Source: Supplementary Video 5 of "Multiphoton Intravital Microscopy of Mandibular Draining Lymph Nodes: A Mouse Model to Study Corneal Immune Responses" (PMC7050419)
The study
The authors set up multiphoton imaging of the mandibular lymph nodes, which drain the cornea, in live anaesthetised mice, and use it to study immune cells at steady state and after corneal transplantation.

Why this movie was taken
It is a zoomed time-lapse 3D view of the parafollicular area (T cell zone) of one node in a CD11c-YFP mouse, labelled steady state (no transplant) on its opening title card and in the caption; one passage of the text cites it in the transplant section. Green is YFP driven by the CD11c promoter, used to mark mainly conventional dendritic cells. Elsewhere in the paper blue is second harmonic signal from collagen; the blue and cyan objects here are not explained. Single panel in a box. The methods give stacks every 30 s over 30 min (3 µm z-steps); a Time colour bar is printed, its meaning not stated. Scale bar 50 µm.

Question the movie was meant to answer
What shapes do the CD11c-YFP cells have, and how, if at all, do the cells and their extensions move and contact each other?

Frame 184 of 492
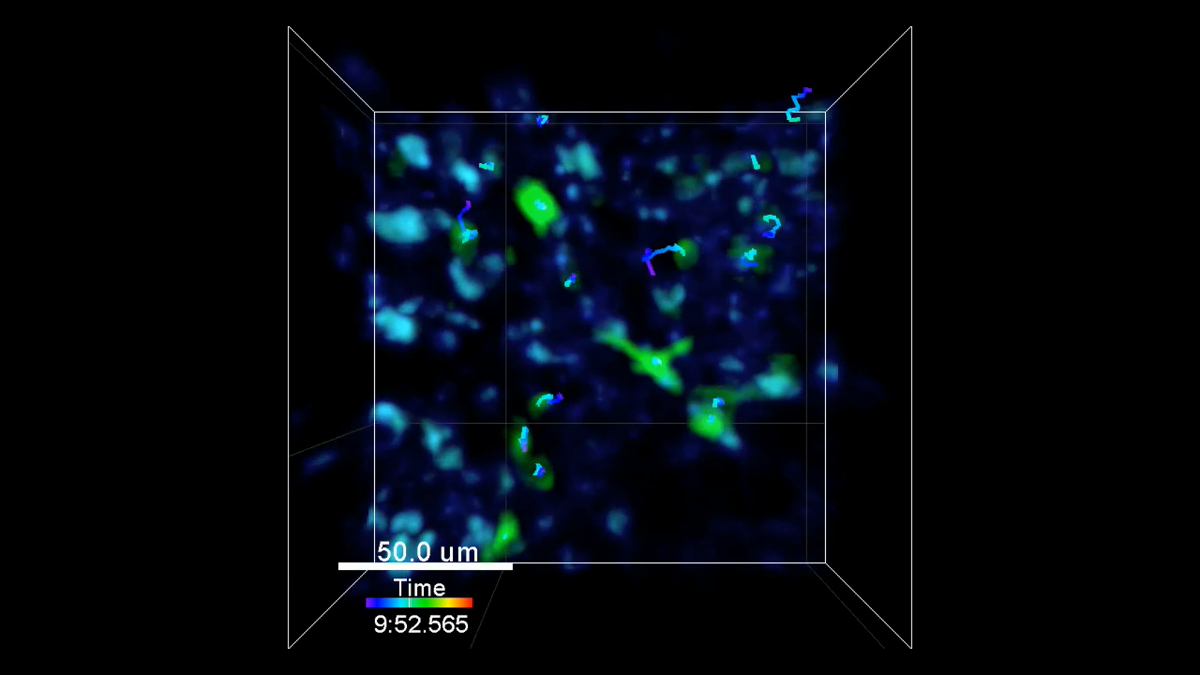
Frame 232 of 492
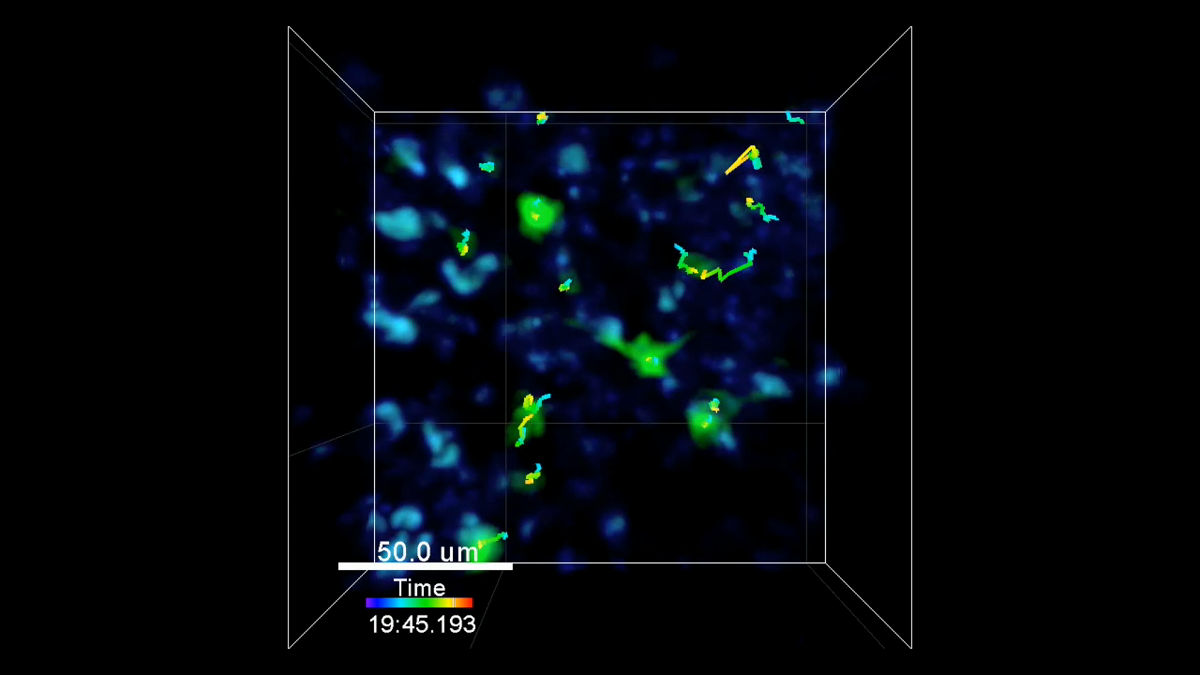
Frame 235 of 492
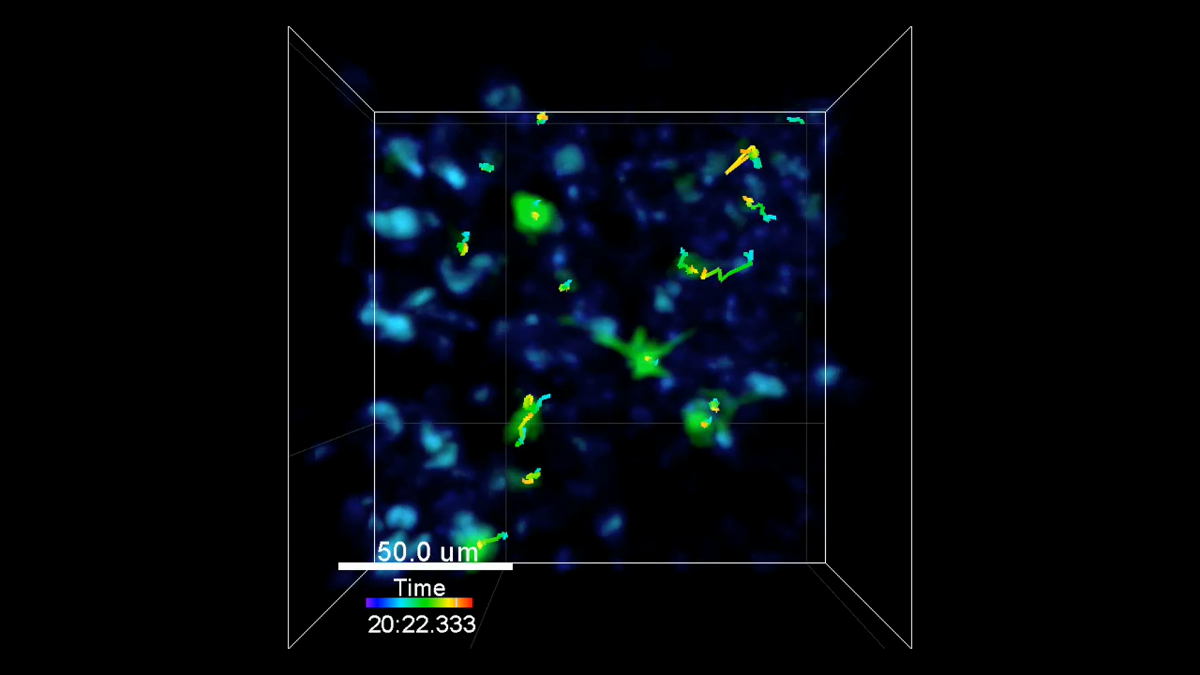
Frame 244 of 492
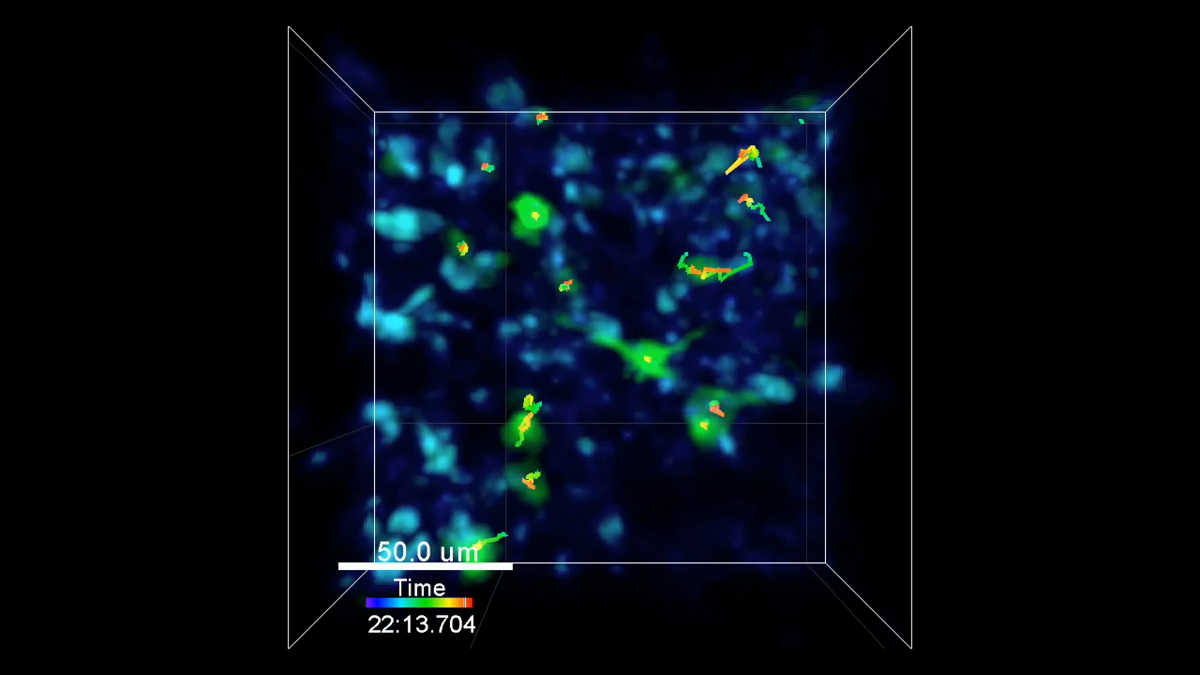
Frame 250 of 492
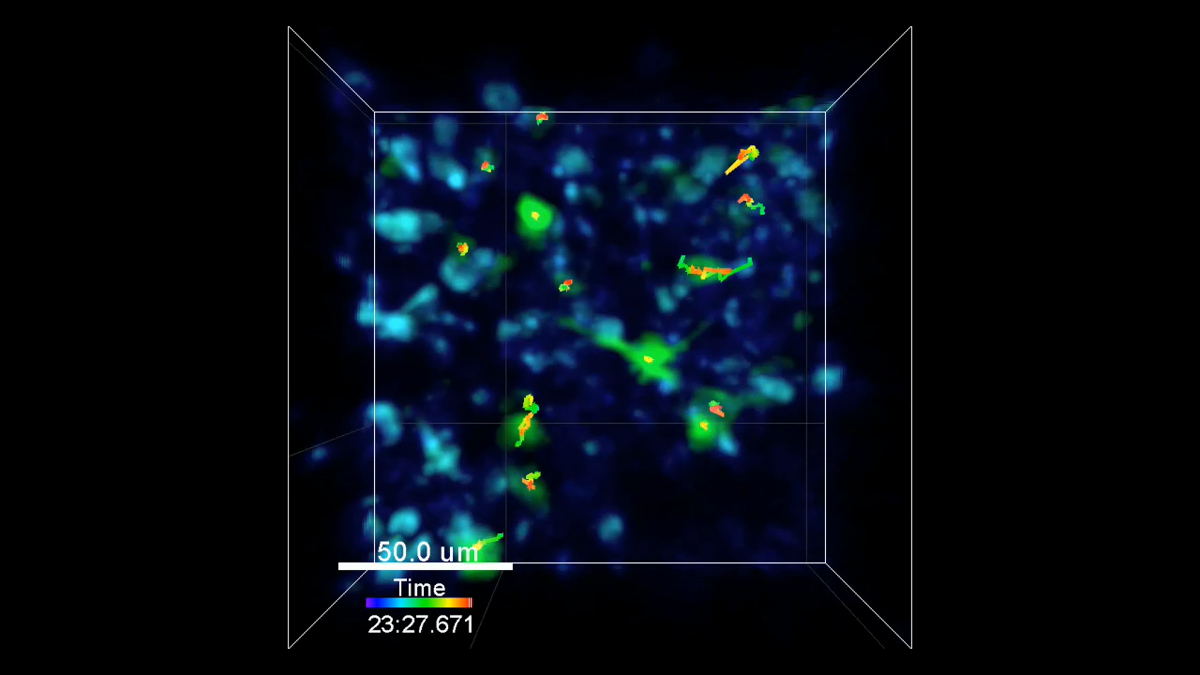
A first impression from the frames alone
A compact cell carrying the unexplained second signal grows a long process around a held body. Seen: this bright object is compact at 0:00, begins a process at about 5–7 min, reaches roughly 10 µm toward the upper right by 12–15 min, and still has it at 23:27, while its body stays near its starting place. The growth happens while overall brightness is falling, so the later brightening did not create it. Known: the paper uses a similar signal for collagen elsewhere, and collagen fibres should not sprout on this time scale. Inference: at least some second-signal objects are living, remodelling cells, perhaps autofluorescent macrophages or stromal cells. They would be a second population of anchored probing cells that the background does not mention. A separate thin cell sliding in beside the object is the main alternative.

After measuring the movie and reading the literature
Unlabelled lymph-node cell seems to grow an arm
In one recording of a resting mouse lymph node, one bright body that the authors do not explain keeps its core in place while a thin rod about 10 micrometres long lengthens from its edge over roughly ten minutes; whether the rod is its own arm or a second thin cell cannot be settled from the movie.

What would settle this cannot be run here: raw slices to test continuity, spectra to identify the signal, and a marker to name the cell. What follows is one body in one recording.

The lymph node's T cell zone holds dendritic cells, moving T cells and resident macrophages that clear dead cells. This movie was made for dendritic cells marked by YFP. Many other bodies look cyan, and the paper does not explain them.

The observation holds. A cyan body at the left edge is compact for the first four to five minutes, then shows a bud that lengthens into a rod pointing up and right. Its bright reach along a fixed line rises from about 4.5 to 13-14 µm, at about 0.7 µm/min, while the core stays within about 2 µm. It grows while the image dims, so brightening did not make it. Whole-scene drift is about 2.4 µm, too little, though local tracking was noisy. Video 4 shows the same rod but is the same recording. The later part of the file is a replay.

Whether the rod is an arm is open. Signal between rod and body never reaches background, which favours an arm. Against it, the dip-to-peak ratio falls from about 0.9 to 0.4, the far end becomes a brighter club, a lobe splits off, the bright core shrinks, and a faint peak already lay ahead on the axis. I put an arm at 0.55, a separate thin cell at 0.33 and depth or drift effects at 0.12.

The cell is unidentified. Green and blue keep a tight relation in cyan pixels, which fits broad autofluorescence but also bleed-through or a colour map. One neighbour bends into a horseshoe, which collagen would not do. In all, 2 of 5 positions viewed closely in Video 5 reshape, and 1 of 5 grows a rod. Two regions of Video 7 gave no clear arm. An automated count failed its own control. The T-Red movie is only weak support, since its blue bodies carry red. The first reader's "second population of anchored probing cells" is therefore not shown.

The paper reports probing only in YFP cells and plots nothing about cyan bodies. The nearest paper opened shows tingible body macrophages with still bodies and restless arms in follicles; lymph-node macrophages have also been recognised by autofluorescence. If real, this is a new setting for a known behaviour. The modest, better supported point is that two bodies in the colour labelled collagen change shape within minutes.

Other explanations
1. A separate thin cell against or over the body that slides out or stretches, about 0.33. For: falling dip/peak ratio, club end, lobe splitting, shrinking core, faint peak ahead at t8. Against: about 0.7 µm/min is slow beside the paper's T cells (12.67 µm/min) and its mean for YFP+ cells (3.58), although that mean includes slower cells; the near end stays attached for over 15 min.

2. Drift, focus change or parallax separating objects at different depths, about 0.12. For: whole-scene shift about 8 px right and 3-4 px up, the same sense as the rod; brightness jump at t34; many single-object tracks also wander by 10-20 px, though that tracker is noisy. Against: the scene shift is about 2.4 µm versus 9-10 µm; the block holding the target's upper side shifts under 1 px; the rod is present before and after the jump.

3. Display brightening, under 0.03: the rod grows during dimming.

4. Collagen second harmonic for this body, under 0.03: compact and reshaping.

5. A YFP-low dendritic cell: not excluded; it sits inside the 0.55 but outside the macrophage 0.35. In Fig 3A,B cyan also arises where YFP overlies collagen.

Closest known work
Nearest opened: PMC7614509 (passages read). Tingible body macrophages in germinal centres are non-migratory with anchored, highly motile processes, seen by intravital imaging. It cites T-zone macrophages that clear dead cells (Baratin 2017, not opened) and says it could not image the T cell zone. Same: held body, moving arm, lymph node. Differs: labelled, identified cells; follicle; immunised mice. Left as new: only one possible arm on an unidentified body in a resting T cell zone.

PMC4358226 (passages read): lymph-node macrophages identified by autofluorescence in two-photon imaging; no arm growth in the passages read.

PMC10947543 (abstract only): macrophages co-localise with reticular cells. PMC8093439 (abstract only): autofluorescence imaging of macrophages in vivo.

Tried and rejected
- Automated count of static blobs gaining or losing reach: rejected. It failed its positive control (target scored only 2.3 µm), and losses outnumbered gains (9 v 6 in Video 5; 172 v 87 in Video 4). No population rate follows.
- Template tracking and block shifts: noisy and inconsistent; they do not fully exclude local depth effects.
- Green-channel crop cut off most of the rod; replaced by a check.
- Frames 255 onward: replay.
- Three searches for T-zone macrophages imaged live found no direct case; they cover titles and abstracts of open papers only.
- Using the T-Red movie as a no-YFP control: downgraded, because its bodies mix red and blue.

